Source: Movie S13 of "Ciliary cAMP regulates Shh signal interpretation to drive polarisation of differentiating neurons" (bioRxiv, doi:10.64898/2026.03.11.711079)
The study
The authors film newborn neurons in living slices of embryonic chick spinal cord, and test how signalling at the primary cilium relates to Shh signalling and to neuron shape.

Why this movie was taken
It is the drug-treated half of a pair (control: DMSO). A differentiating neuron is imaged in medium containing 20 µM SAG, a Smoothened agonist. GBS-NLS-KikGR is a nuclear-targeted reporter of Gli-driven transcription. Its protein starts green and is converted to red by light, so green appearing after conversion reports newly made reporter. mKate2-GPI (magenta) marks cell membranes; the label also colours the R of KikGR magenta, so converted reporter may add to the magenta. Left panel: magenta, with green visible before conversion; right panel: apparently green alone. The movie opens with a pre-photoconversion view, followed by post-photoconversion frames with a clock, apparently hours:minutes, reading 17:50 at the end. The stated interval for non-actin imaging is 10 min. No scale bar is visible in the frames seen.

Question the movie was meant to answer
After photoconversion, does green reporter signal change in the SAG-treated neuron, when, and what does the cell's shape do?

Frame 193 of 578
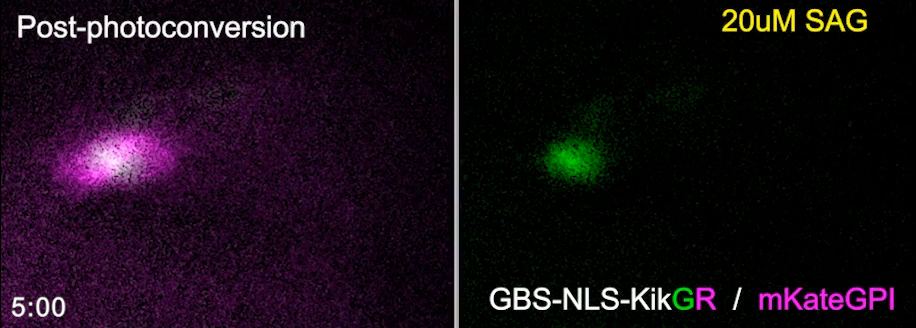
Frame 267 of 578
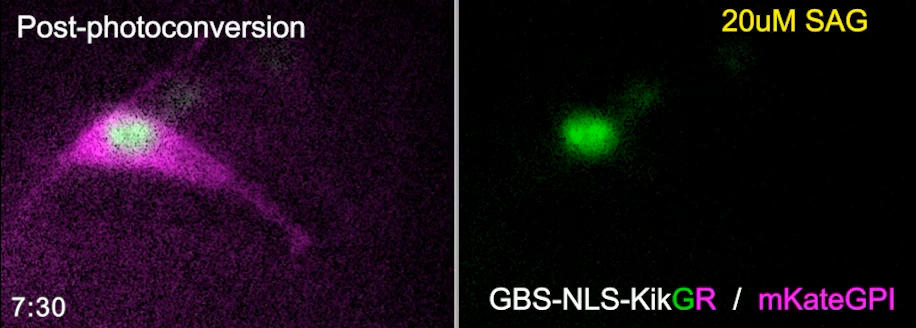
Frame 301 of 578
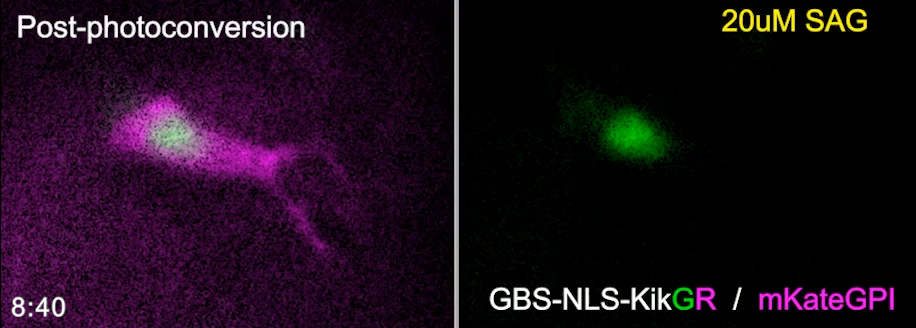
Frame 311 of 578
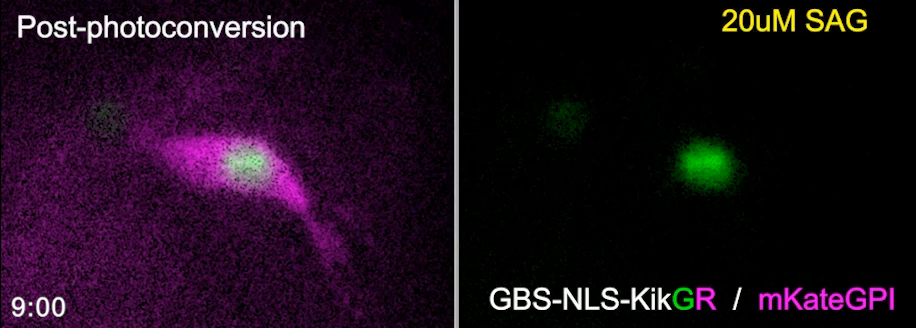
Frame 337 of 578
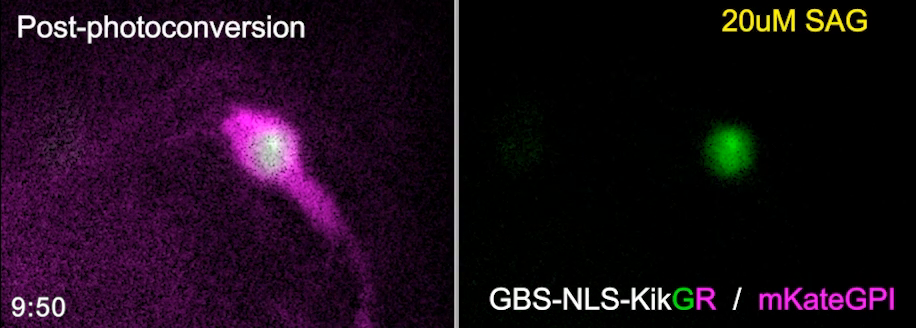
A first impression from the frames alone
Gli reporter rises and then falls in one long pulse with SAG apparently still present. After a baseline of more than two hours, nuclear reporter steps up at 2:50, climbs to about 8:10, falls from about 9:20 and nearly levels off at roughly a fifth of its peak. Constant synthesis against first-order loss should reach a plateau, so synthesis probably dropped. The neuron may have a limited competence window, for example through change at the primary cilium or pathway adaptation under direct Smoothened activation. Bleaching, nuclear depth, SAG depletion and conversion by imaging light compete. This is one cell.

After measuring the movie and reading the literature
SAG-treated neuron's Gli reporter rises, then fades
In the one SAG-treated young neuron filmed with this reporter, newly made green signal builds up for about eight hours and then falls to roughly a fifth, a fall the paper's figure stops short of showing and whose cause, signalling or loss of the fluorescence itself, this single movie cannot settle.

What is missing comes first: no reference nucleus, no second photoconversion, no raw stack and no second SAG cell is available, so the cause of the fall described here is untested.

A newborn neuron normally stops Gli-driven transcription as it differentiates. The paper uses SAG to force that programme on and reports green reporter returning within about 200 minutes in 15 of 21 cells. Movie S13 shows one of them, and runs eleven hours past the last published panel at 6:30.

In this single nucleus, green lifts off at about 2:50, reaches a partly clipped peak at 7:30-8:10, steps down by a quarter at 8:30 as the cell moves, partly recovers, and declines to about a fifth by 15:00, then levels. The decline has an apparent half-life of 3.0-3.4 h. The first reader's observation holds.

Contrast rescaling is unlikely because background darkens as the nucleus fades. Defocus is not evident: the edge stays sharp and cell red grows until it saturates. In both other movies where reporter recovers, it keeps rising: one GPR161-depleted neuron past 14 h and one progenitor's daughters to nearly 12 h. Three control movies show no sustained recovery, but the DMSO control ends at 5:00 and cannot test a late fall.

The reader's inference that synthesis dropped needs one more step: existing protein must also disappear within hours. There is a hint that it can. Before conversion, the DMSO neuron loses 18% of summed nuclear green over six views, which, if they are 10 min apart, is close to the S13 rate. That supports lower synthesis exposing an ordinary loss. But that loss is not monotonic, its background falls too, and it may itself be bleaching or focus. Against a purely biological reading, S13 background green falls to zero while S8, S10 and S12 stay near-flat, a faint second nucleus fades by 11:00 near the panel edge, and the first drop coincides with movement. I put reduced Gli-driven synthesis at about 45%, increased bleaching or conversion at 25%, depth or baseline at 20%.

Pulse-like Gli activity is known. In mouse neural tube GBS-GFP falls even under a direct Smo agonist (PMC4396374), and differentiating spinal cells lose Hh response (PMC7252506; PMC6733594). What remains new is the time course in one SAG-treated neuron. Figures 3 and S3 are the reporter figures; neither plots it.

The decisive next step is to plot raw nuclear green beyond 8 h for the authors' 15 recovering SAG cells against the 14 GPR161 cells, then reconvert at 10 h.

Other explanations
1. Increased bleaching or green-to-red conversion by imaging light, with synthesis unchanged, about 25%. For: green drops with no conversion step in S12 (-18%), S13 (-10% sum) and S8 (-45% sum, but the nucleus moved about 40 px between views), and Fig. S3B plots a pre-conversion fall; S13 background green goes to zero whereas S8, S10 and S12 are near-flat after conversion (S9: 38 to 31). Against: constant loss gives a plateau; S11 and S8 do not fall. S11 is mixed before conversion (-9% sum, +9% peak) and S9 does not decline, 11 to about 17-31 (unreliable tracking). Red saturation makes conversion untestable.
2. Depth, plane or baseline change, about 20%. For: 25% step at 8:20-8:30 with movement; background red peaks near 9 h then declines; the dim second nucleus, 27-31 levels at 9:00-10:20 (one reading of 21), is 15 at 10:40 and 3.5 at 11:00, near the panel edge. Against: nucleus stays sharp, cell red brightens. Stacks of 40-50 sections were taken; plane or projection is not stated in what I read.
3. Cell decline or general loss of expression, about 8%. For: soma rounds, protrusions unstable. Against: motile and bright in red to 17:50.
4. Per-frame contrast stretching, about 2%: background should rise as the nucleus dims; it goes to zero.
SAG depletion is a possible cause within the best reading, not a separate rival: SAG is added at the start and no replenishment is described in the passages read.

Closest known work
Nearest: PMC4396374 (Cohen 2015, opened). Same: GBS reporter of Gli activity, rise then decline, and decline in ventral mouse neural tube even under a direct Smo agonist (Purmorphamine, medium replaced at 12 h). Differs: GFP intensity profiles of neural tube sections at 12 and 24 h, not one postmitotic neuron followed live; NIH3T3 cells do not adapt there.
PMC7252506 (same group, 2020, opened): Gli reporter activity is rapidly lost during apical abscission and not re-established during retraction (7 cells); no SAG pulse in passages read.
PMC6733594 (opened): photoconvertible Kaede reporters show loss of Hh response as zebrafish spinal cells differentiate, using repeated conversion times because fluorescent proteins are long-lived.
PMC2872819 and PMC2592542 (opened): KikGR properties; no in-cell half-life found in passages read.
PMC4449290 (title and abstract opening only): Notch and Shh responsiveness.
Left as new: only the time course of rise and fall in 1 SAG-treated newborn chick neuron.

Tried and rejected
Per-frame autoscaling: rejected. Simple defocus: not supported. Second nucleus as bleaching control: unreliable, tracker often took the main nucleus halo before 9:00 and the nucleus reaches the panel edge. Green-to-red conversion test: red saturated. Noise-versus-mean test: inconclusive because of clipping and compression. First two S11 measurements locked onto labels; replaced by a check, which may still miss the nucleus when dim. Control nuclei, same measure with pre-conversion frames as positive control: S12 162 before (but 7 and 0 in two other pre-conversion frames, where the measure missed the nucleus), then -0.2 to 2.1 after; S10 30 before, -0.7 to 9.6 after; S9 20 before, 0.5 to 8.5 after with unreliable late tracking. So no sustained recovery, but S12 ends at 5:00, before S13 peaks, and cannot test an 8 h fall.

